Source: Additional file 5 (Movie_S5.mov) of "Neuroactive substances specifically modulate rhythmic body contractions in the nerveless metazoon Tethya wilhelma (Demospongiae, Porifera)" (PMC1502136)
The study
Sponges have no nerves or muscles, yet they move and change body size. The authors add substances known as chemical messengers in animals with nervous systems to the water around the sponge Tethya wilhelma. They follow its behaviour by time-lapse imaging, measuring projected body area.

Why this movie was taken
It is the adrenaline test. One living, unstained, whole sponge is filmed in a closed, aerated seawater chamber. Adrenaline is injected into the circulating water, not directly onto the animal, to about 44 µM, and later washed out with fresh seawater; the movie is said to mark the application period. Images are greyscale, flash-lit, with the whitish sponge on a black background; thin projections are body extensions. There is no fluorescent marker. The printed clock runs from 0 to 1149 min, about 3 min per frame; scale bar 5 mm. Some shifts in perspective are unintended camera movements.

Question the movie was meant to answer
Does adrenaline in the water change the sponge's body size, shape, surface or extensions over time, and if so, how?

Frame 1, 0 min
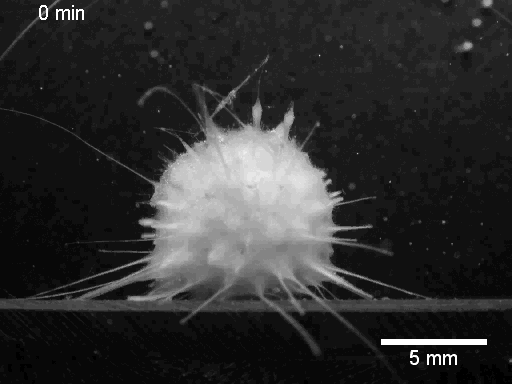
The animal is a single *Tethya wilhelma*, a globular demosponge built around a water-filled canal system. In sponges generally, flagellated choanocytes draw water through surface pores into chambers, and it leaves through an osculum. Flat pinacocytes cover the outside and line the canals, enclosing a mesohyl of mobile cells, collagen and siliceous spicules. Work on this species shows rhythmic contractions over hours that narrow the canals and expel water, followed by slower re-expansion. Pinacocytes are thought to be the main contractile cells, so body area is a readout of their tension and of the water held inside.

The experiment asks whether cells without nerves can detect adrenaline and coordinate a whole-body response. Because the sponge also contracts spontaneously, one contraction alone would not prove an effect; its timing and the later rhythm matter.

At 0 min the sponge seems largely expanded, a full, rounded dome about 8 mm across with gently uneven skin, although a single frame cannot establish its phase. No application mark is visible, so this is presumably baseline. Basal extensions reach the substrate and probably anchor it, while others project freely into the water. Two stalked swellings near the top may be buds. The small dark surface pits could be pores, but I cannot identify an osculum.

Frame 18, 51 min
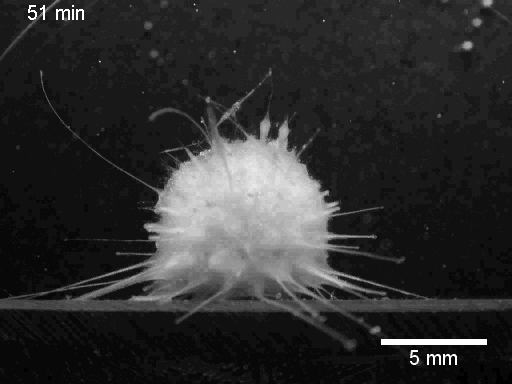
The sponge goes through a whole-body contraction and most of a re-expansion. With no application mark shown, this is presumably its spontaneous rhythm and serves as a baseline for judging adrenaline. The body is only slightly smaller at 9 min, shrinks steeply by 18 min and is smallest near 24 min, at roughly 60% of its starting projected area by eye. It then swells more slowly and is still slightly below its initial size at 51 min, so it did begin largely expanded.

Height and width fall together, which points to coordinated tension across the body. Pinacocytes probably shorten, narrow the canals and drive water out; as they relax, choanocyte pumping and elastic recoil of the mesohyl could refill the system. The outflow itself is not visible.

The basal extensions stay attached while the dome shrinks, leaving a flared base. Several front extensions now end in knobs. The long upper filament swings back and forth, probably carried by the water.

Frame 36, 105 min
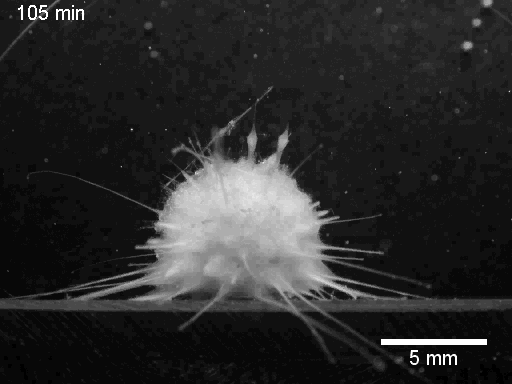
The sponge finishes refilling, holds near full size for about half an hour, then starts a second whole-body contraction. It is broadest from roughly 69 to 96 min. By 105 min the dome is lower and narrower, having lost about a quarter of its projected area in 9 min. Contraction onsets at about 9 and 96 min suggest a cycle near 90 min. With still no application mark, this probably adds to the spontaneous baseline, although two events cannot establish a stable rhythm. The abrupt start after a plateau suggests that an internal pacemaking or signalling process triggers pinacocyte tension, rather than tension building steadily; the signal is unknown.

The extensions follow a slower course. One free lateral extension and several front ones reach farther out, mostly before the dome shrinks, as the lateral one's terminal knob becomes less distinct. Pinacocytes and mesohyl cells probably remodel these outgrowths separately from body contraction. The stalked swellings remain distinct while the surface beneath them sinks.

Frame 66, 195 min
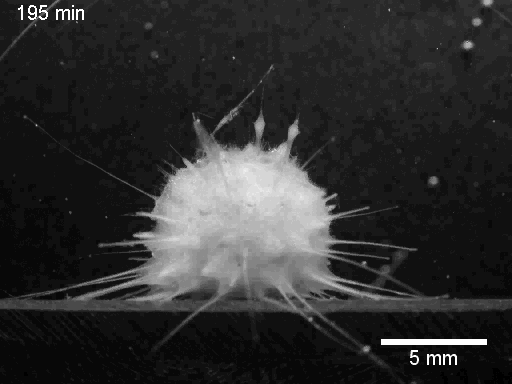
The sponge completes its second contraction, refills, and appears to begin a third. The dome is about as small at 120 min as at 105, so the minimum probably fell between them. Most of the lost size returns by 135 min, followed by slow gain to about 180. Fast recovery and then slow filling would fit pinacocyte relaxation releasing the canals, with choanocyte pumping topping them up.

By 195 min the crown has dropped while the width falls only slightly, an area loss of roughly a tenth. This onset between 180 and 195 min, after those near 9 and 96, strengthens the case for a roughly 90-min rhythm. With no application mark yet, it still reads as baseline.

Several lateral extensions lengthen by about 1 mm or more beyond the body's own widening, and keep that length as the crown sinks. This supports slow outgrowth by cell rearrangement, separate from body tension. The long upper filament's changing bend more likely reflects water flow.

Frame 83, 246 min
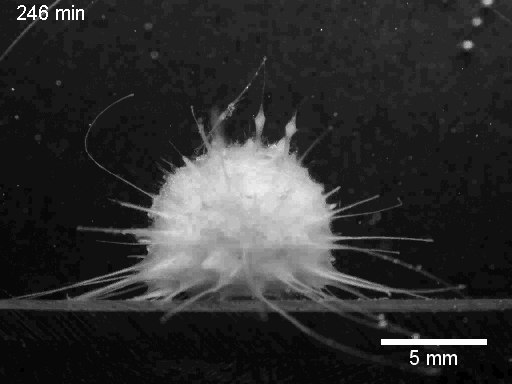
The sponge completes the third contraction it had begun at 195 min, then refills. The dome is smallest in this interval at 204 min, having lost roughly a third of its 195-min projected area by eye as crown and flanks drew in together. It is slightly larger by 213 min, regains most of its size by 222 and then fills slowly, ending a little above its 195-min size. This again fits pinacocyte tension releasing quickly, with pumping finishing the refill. At this pace the next contraction would be due around 280 min. With no application mark, this still reads as spontaneous rhythm.

Several lateral extensions on both sides gain another 0.5–1 mm, beyond the slight widening of the flanks, so outgrowth appears to continue through contraction and recovery. The longest lateral filament curls back and a front extension bends, more likely flexible strands yielding to water flow than active movement. A dark spot on the dome at 213 min probably is an extension's out-of-focus tip rather than an osculum, because it later rises clear of the crown.

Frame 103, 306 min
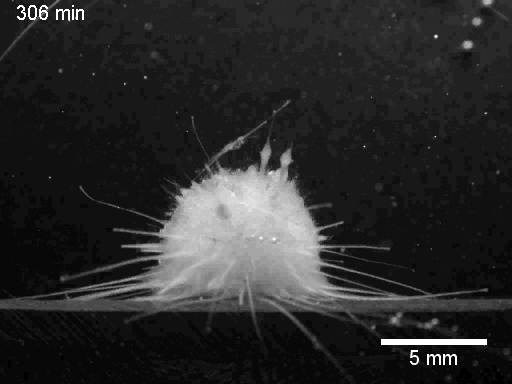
The sponge holds its refilled size until about 285 min, then makes a fourth whole-body contraction. By 297 min it has lost roughly a third of its projected area as crown and flanks draw in; by 306 it is slightly wider and taller, so pinacocyte tension is probably already easing. Onset soon after 285 fits the roughly 90-min rhythm, perhaps slightly late. With no application mark shown, this still reads as spontaneous.

During the plateau, a lateral and a basal extension lengthen by nearly 1 mm without matching body growth, while the long upper filament loses about 2 mm of visible length, mostly before the body contracts, and ends with a small knob. This is probably withdrawal, although curling toward or away from the camera could exaggerate it. Outgrowth and withdrawal therefore run side by side, separate from fast contraction.

Between 297 and 306 min the stalked swellings shift sideways and closer together while the substrate stays put, so the crown has probably tilted or turned, perhaps through uneven tension or changing attachment. The blurred upright tip disappears as a dark patch appears on the dome; it could be that extension now seen against the body, though an opening cannot be excluded.

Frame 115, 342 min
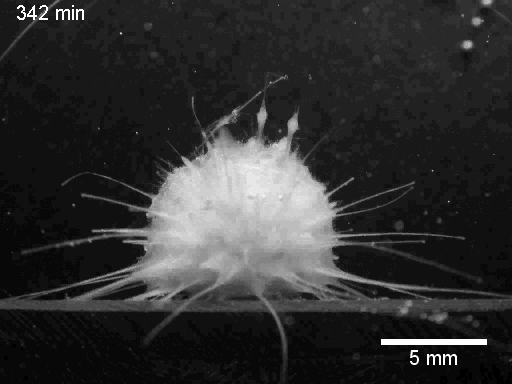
The sponge completes recovery from its fourth contraction. It expands steeply between 306 and 318 min, as crown and flanks spread together, then fills more slowly, reaching about 1.4 times its 306-min projected area by eye. This repeated fast-then-slow course again fits pinacocyte relaxation reopening the canals, followed by gradual filling through choanocyte pumping. With no application mark, it still reads as baseline; a roughly 90-min rhythm would put the next onset near 375 min.

The stalked swellings spread apart again by 312 min, so the crown shift noted at 306 was temporary, perhaps uneven tension during early relaxation. The dark patch rises with the swelling dome, shows a stalk beneath it and clears the crown by 330 min, so it is an out-of-focus extension, not an osculum.

The flanks lift most lateral extensions outward and upward; one lengthens by nearly 1 mm beyond that movement, probably continuing slow outgrowth. A front basal extension bends sharply near the end, more likely passively than by growth.

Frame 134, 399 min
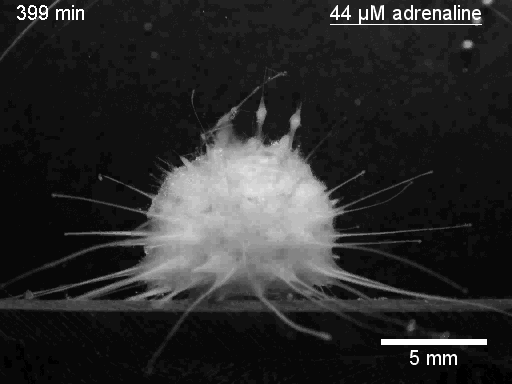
The sponge, now in adrenaline, stays expanded instead of starting its fifth contraction. The application mark appears at 345 min, and through 399 the crown and flanks hold close to their 342-min outline, so adrenaline triggers no visible contraction in about 54 min. The onset due near 375–380 is overdue: at least 110 min have passed since the last one. Adrenaline may be delaying the trigger for pinacocyte tension, but earlier cycles were already lengthening slightly (about 90, 92 and 96 min), so simple drift remains possible.

The extensions keep remodelling. Several lateral ones lengthen by about 1 mm or more with no widening of the flanks. The long upper filament bends, then ends roughly 2 mm shorter with a terminal knob, and a front basal one straightens, then draws back with a thickened tip. These probably reflect cells withdrawing along the strand, although turning toward the camera could exaggerate the shortening. Because both outgrowth and this filament's shortening preceded adrenaline, I cannot attribute either to the drug.

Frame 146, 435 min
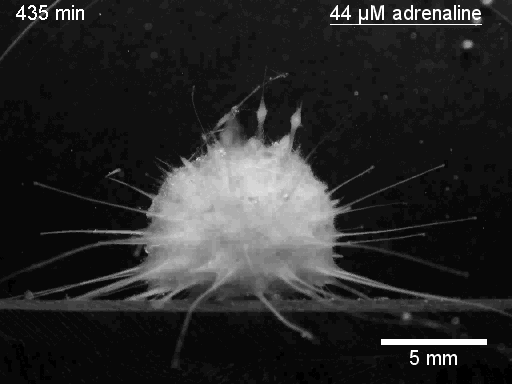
The sponge keeps its pinacocyte tension low and its canals presumably open: after 90 min of marked adrenaline exposure, the crown and both flanks still match their 399-min outline. Nearly 150 min have passed since the last contraction began, against roughly 90–96 min between earlier onsets. The slow lengthening of those cycles would hardly predict such a gap, so drift now looks less likely and a delayed trigger more so. Adrenaline may act on the unknown pacemaking signal or on the pinacocytes' readiness to contract, but disturbance from the injection remains possible, and one delayed cycle cannot separate these.

The outgrowths stay active. Two lateral extensions on one flank gain about 1 mm and two upper ones opposite gain roughly 0.5 mm, while the flanks stay still, so cell rearrangement along the strands probably continues in adrenaline. The front basal extensions swing, one ending with a shorter visible reach, which could be withdrawal or turning toward the camera. Another lateral extension hooks at its tip.

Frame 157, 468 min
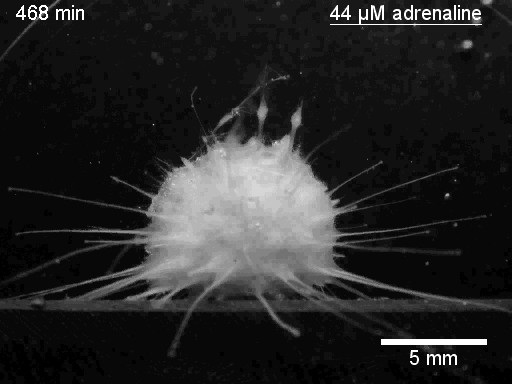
The sponge remains in its relaxed, water-filled state after 123 min of marked adrenaline exposure. Crown and flanks keep their 435-min outline throughout, so no contraction of the earlier size occurred and reversed in between. About 180 min have passed since the last onset, roughly twice the earlier cycle, so the trigger for pinacocyte tension now seems strongly delayed or temporarily suppressed. The full dome shows that the canals still hold their water, but not whether choanocytes are pumping normally. Whether contractions resume, in adrenaline or after washout, will matter most.

The extensions stay active, so the animal is not generally immobilised. Two lateral ones on one flank gain about 1 mm and several opposite gain roughly 0.5 mm while their bases stay put. Such speed is far too fast for cell division and fits cells rearranging or stretching along existing strands. One front basal extension ends nearer the body with a knobbed tip, probably partial withdrawal, although turning could mimic it.

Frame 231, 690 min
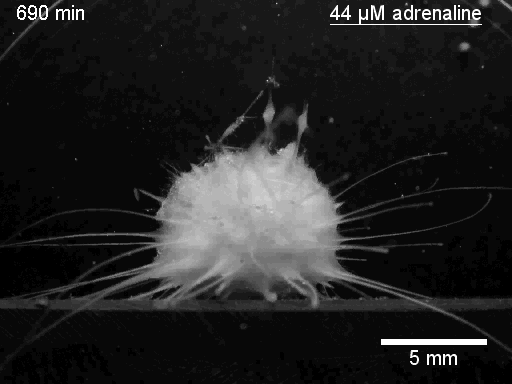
The sponge makes its first contraction in adrenaline, refills, and begins another. It stays expanded until about 522 min, only slightly smaller than at 468. Contraction then starts near 525–528, about 240 min after the last onset and roughly two and a half baseline cycles, and the body is smallest near 540. It loses only about 30% of its projected area, against about 40% in each baseline contraction, yet shrinks and refills at the usual pace and is full by about 600. Adrenaline has therefore not blocked pinacocyte shortening; it seems to delay the trigger and perhaps weaken the contraction or its spread. Between about 612 and 645 the body slowly loses another 7–9% and regains part of it, perhaps a weak rise in tension. By 690 crown and flanks are drawing in, so a second contraction begins near 687, about 160 min after the first: still slow, but less so.

The extensions move in opposite directions. One long front basal extension steadily loses about 3 mm of visible reach from 585 to 663 min, with no step at either contraction, and ends curled with a thick tip, probably withdrawn by cells along the strand, although turning could contribute. Lateral extensions on both flanks reach farther than at 468.

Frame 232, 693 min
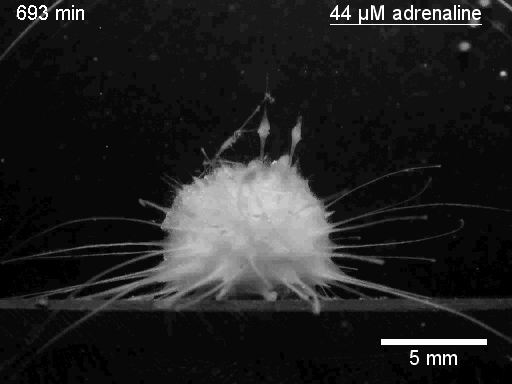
The sponge is now clearly contracting while still in adrenaline, so the drop beginning by 690 min was a real onset. In 3 min the crown sinks about 0.6 mm and the flanks close in by about 0.7 mm in total, costing roughly 15% of projected area by eye. That is at least as fast as the average loss in the baseline contractions, although I cannot yet judge the final depth. Pinacocytes can therefore still shorten together and presumably squeeze water from the canals. This makes a failure of the contractile cells unlikely and favours adrenaline acting on when contraction is triggered, unless the animal has partly adapted.

The stalked swellings ride down with the crown, and most lateral extensions follow their bases inward, so they are carried rather than withdrawn; one hooks more sharply at its tip, probably by passive bending. The basal extensions hold their contact with the substrate. The blurred upright extension leaves the crown outline as a dark patch appears on the dome, much as at 306 min, so that patch is probably not an osculum.

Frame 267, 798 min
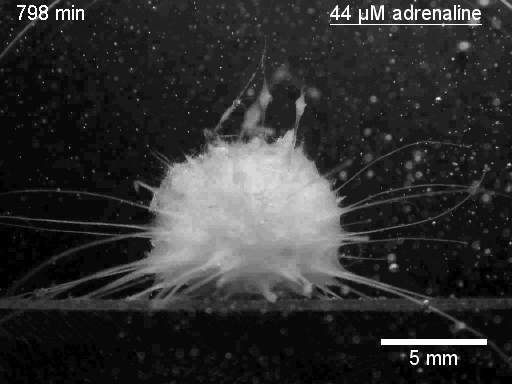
The sponge completes its contraction and refills while still in adrenaline. The body is smallest at about 699 min, having lost only about 30% of its earlier expanded area, against about 40% in baseline. It swells fastest from about 705 to 720 min, then fills slowly to a plateau from roughly 744 to 795, reaching about 1.3 times its 693-min area. Relaxation and canal refilling thus keep their usual speed, while contraction is shallower. Pinacocytes may shorten less, fewer may take part, or the canals may hold less water to expel, because the body was already slightly smaller beforehand. By 795 min, about 107 min after the onset, no clear contraction has followed, against 90–96 min between baseline onsets, so the trigger also still looks slow.

Two front basal extensions lose visible reach and a short, thick-tipped lateral one shortens by about 1 mm, probably by cells withdrawing, although turning could contribute. The blurred upright extension clears the crown again, supporting the view that the earlier dark patch was not an osculum.

The particles suddenly filling the water at 798 probably reflect disturbance, perhaps water exchange, rather than sponge outflow. The body has shrunk only a few per cent by then.

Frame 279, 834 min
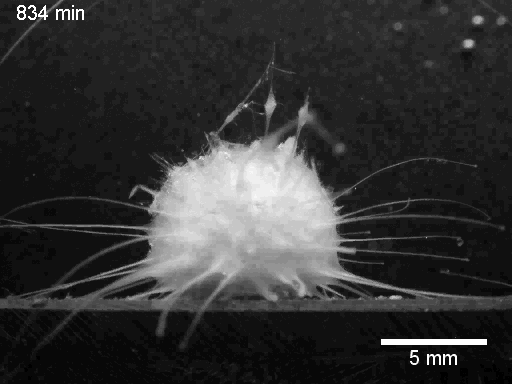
The sponge makes a fast whole-body contraction just as adrenaline exposure ends, then refills. By 801 min the application mark and most particles are gone, supporting water exchange at 798, and the crown and flanks have already drawn in, costing about 15% of the projected area in 3 min. The body is smallest near 810, at about two-thirds of its 798-min area, then swells fastest around 816 to 822 and regains that area by 834. Measured from the plateau, the loss approaches 40%, deeper than in the contraction at 699 and close to baseline, so pinacocytes shorten and relax fully again.

The onset, near 798, comes about 110 min after the last, still slower than baseline. It may be spontaneous, but because it coincides with the exchange, flow, particles or adrenaline removal could have triggered it; other sponges contract in response to disturbance (PMC11883242). The next interval will better test recovery.

The stalked swellings converge, then separate, as they did around 306, again suggesting temporary uneven tension in the crown. Two front basal extensions abruptly project past the substrate edge, more likely displaced by water than newly grown. The blurred upright extension swings across the dome, casting the familiar dark patch.

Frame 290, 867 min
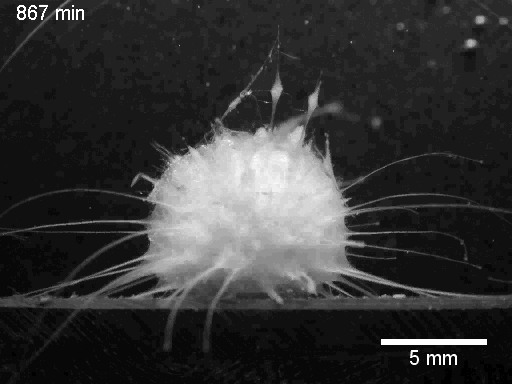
The sponge keeps filling after the contraction that coincided with the end of adrenaline exposure, then settles at an unusually expanded size. Crown and flanks spread by roughly 0.4–0.6 mm, adding about 14% to the projected area, so the body overshoots its 798-min size and ends nearly a tenth larger than any earlier plateau. A small camera shift makes the exact comparison uncertain, but the dome is fuller. Most of this gain comes by about 852 min, and the outline then changes little. Low pinacocyte tension with continued choanocyte pumping would fit; relief from adrenaline, or the fresh seawater itself, could explain the extra filling.

No new contraction has begun about 70 min after the last onset, which does not yet test recovery: a 90–96-min rhythm would predict the next near 890–895 min, a still-slowed one later.

The long lateral extensions on one flank bend and swing back between frames, probably moved passively by water, which hides any small growth. The two front basal extensions bend downward, perhaps sagging rather than lengthening. A pointed process on the upper flank becomes more exposed, partly as the swelling dome carries it outward.

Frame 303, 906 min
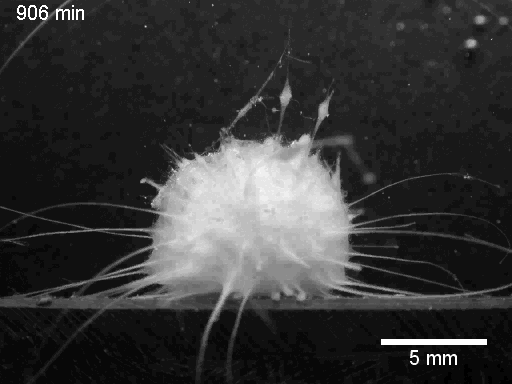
The sponge tilts on its base, probably toward the camera, and then seems to start contracting. It stays expanded until about 894 min; from about 894 features on its front surface sink, by 906 by about 0.8 mm, while the crown drops only about 0.5 mm and the body width hardly changes. The substrate stays in place, so this is not camera movement. The stalked swellings move sideways together, and front extensions come into fuller view as the surface turns. Altered grip or tension in the basal extensions could do this; known work shows the species can crawl, but I cannot tell active movement from passive sagging.

The projected area falls by about 5% from 900 to 906 min, faster than the tilt alone began, so early pinacocyte shortening probably adds to the crown drop. An onset near 903 would come about 105 min after the last, just beyond the 90–96-min baseline, so the trigger may still be slightly slow after washout.

The lateral extensions descend with their bases. The two front ones drop farther, past the visible field, so bending, turning and growth cannot be separated.

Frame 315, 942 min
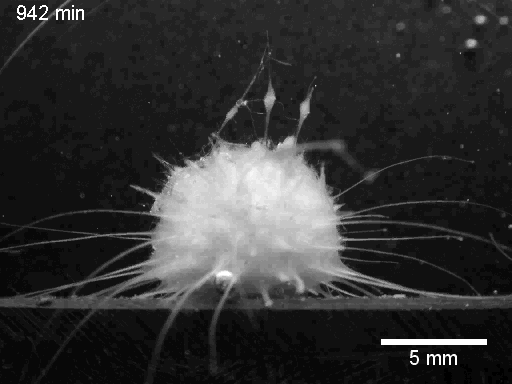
The sponge makes a full whole-body contraction, the first to begin after adrenaline exposure ended, and largely refills. Crown and flanks draw in quickly between 906 and 918 min. The body is smallest around 921–924 at roughly two-thirds of its 906-min area, then swells steadily to about nine-tenths by 942. The loss from the plateau, a little over 40%, matches baseline and exceeds the roughly 30% seen in the first two contractions in adrenaline, so pinacocytes shorten strongly and canals refill normally; the fall is slightly slower than before.

Its onset, near 903 min, comes about 105 min after the last. That is nearer the 90–96-min baseline than the long delay first seen in adrenaline, suggesting the trigger is recovering, though one interval cannot separate this from drift or adaptation.

The stalked swellings stay apart through most of the shrinkage and come together only at about 924–927, just after the minimum, before separating. Crown distortion thus seems to belong to peak contraction and early relaxation rather than to shrinkage in general. They end about 0.8 mm back from their 906-min position, so the lean has partly reversed. A knobbed lateral extension straightens and tapers, perhaps resuming outgrowth.

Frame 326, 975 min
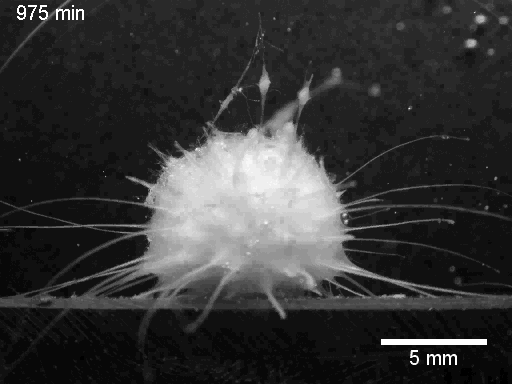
The sponge finishes refilling after its first post-adrenaline contraction and stays expanded. The crown rises by about 0.6 mm and the flanks spread slightly, adding roughly a tenth to the projected area. Much of this comes by about 960 min, before the outline levels off, so relaxed pinacocytes and continued pumping again probably complete the refill. At about 65–72 min since the last onset, no new contraction is due even on the baseline rhythm, so the recovery of the trigger remains untested.

The front basal extensions remodel in opposite directions. The two long ones lose about 2 mm of visible reach, one ending with a thick tip, probably through cellular withdrawal, although they also swing. A short neighbour lengthens by roughly 0.5–1 mm and straightens, suggesting local control of outgrowth. Lateral extensions mostly rise with their bases.

A round, rimmed patch becomes clearer below the crown; it could be an osculum, but a shadow from the nearby out-of-focus extension is equally possible.

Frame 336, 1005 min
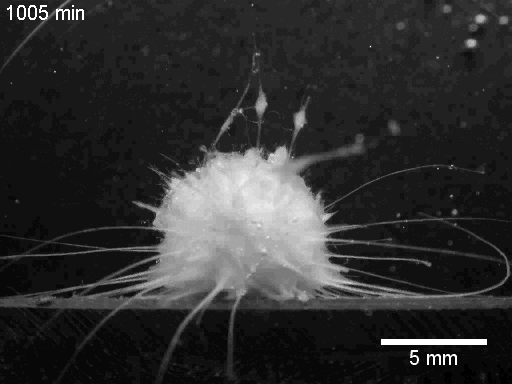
The sponge begins its second contraction since adrenaline was removed, and its timing suggests that the trigger is back near its baseline pace. Crown and flanks hold their plateau until about 996–999 min. By 1005 the crown has dropped about 1 mm and the body is roughly 1 mm narrower, costing about a quarter of its projected area. The rapid, combined loss of height and width again fits pinacocytes shortening together and narrowing the canals. Its onset comes about 97 min after the last, just at the upper edge of the 90–96-min baseline, so recovery after washout looks more likely, although slow adaptation remains possible.

Lateral extensions descend with their bases. Two front ones reach much farther below the substrate edge within minutes, and a long strand near one flank now forms a loop. Swinging, tilting or released attachment is likelier than growth.

The rimmed patch stays faintly visible as the blurred extension swings sideways, slightly weakening the shadow explanation, but it still cannot be identified as an osculum.

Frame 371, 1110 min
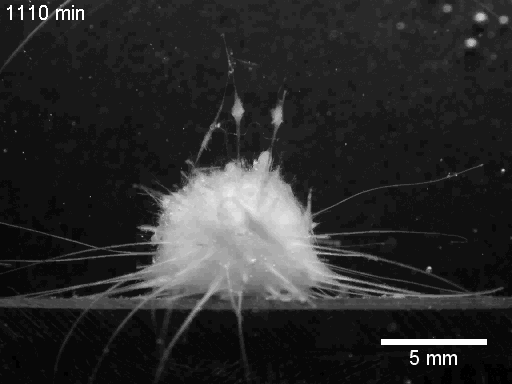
The sponge recovers from its second post-adrenaline contraction, then makes a third. The body is about as small at 1023 min as at 1005, with the minimum between them near 1014. It regains most of its size by 1056 and is full from about 1074 to 1092. By 1110 the crown and width have each shrunk by roughly 1.5 mm or more, costing about a third of the 1092-min area. Pinacocytes thus still contract at normal strength. This onset, near 1098, comes about 98 min after the last: near the baseline rhythm but perhaps slightly slow, suggesting largely recovered triggering, though drift cannot be excluded.

The stalked swellings are closest near 1017, just after the minimum, and have separated by 1041, yet keep their spacing at 1110 although the body is already small. Their convergence therefore again belongs to peak contraction and early relaxation, not to shrinkage in general. At 1110 they shift sideways together, so the crown leans.

A front basal extension gains about 2 mm of visible reach, then loses it as the body contracts; turning probably contributes.

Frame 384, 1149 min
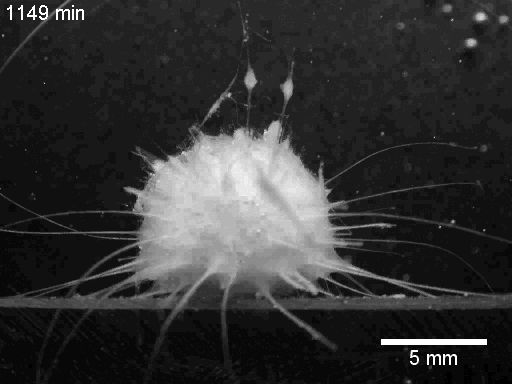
The sponge bottoms out in its third post-adrenaline contraction and refills. It is smallest near 1113–1116 min, enlarges fastest until about 1128, then gains more slowly. By 1149 the crown has risen about 1.5 mm and the body widened, to roughly 1.4–1.5 times its 1110-min area. Pinacocyte relaxation and canal refilling therefore still work after washout.

The stalked swellings converge at 1116–1122 and separate by 1128, supporting a brief crown distortion tied to maximal contraction and early relaxation. Lateral extensions rise with their bases; a front basal extension swings into view within minutes, too abruptly to show growth.

The movie ends before another contraction is due. Overall, this animal contracted every 90–96 min before adrenaline, losing about 40% of its area. In adrenaline it showed no immediate contraction, waited about 240 min and then 160 min between onsets, and lost only about 30% in each of those two contractions. Full depth was back by the contraction that began at washout, and intervals settled at about 97–105 min. A reversible slowing of the trigger with weaker contraction fits best, but one animal cannot exclude drift, disturbance or adaptation.

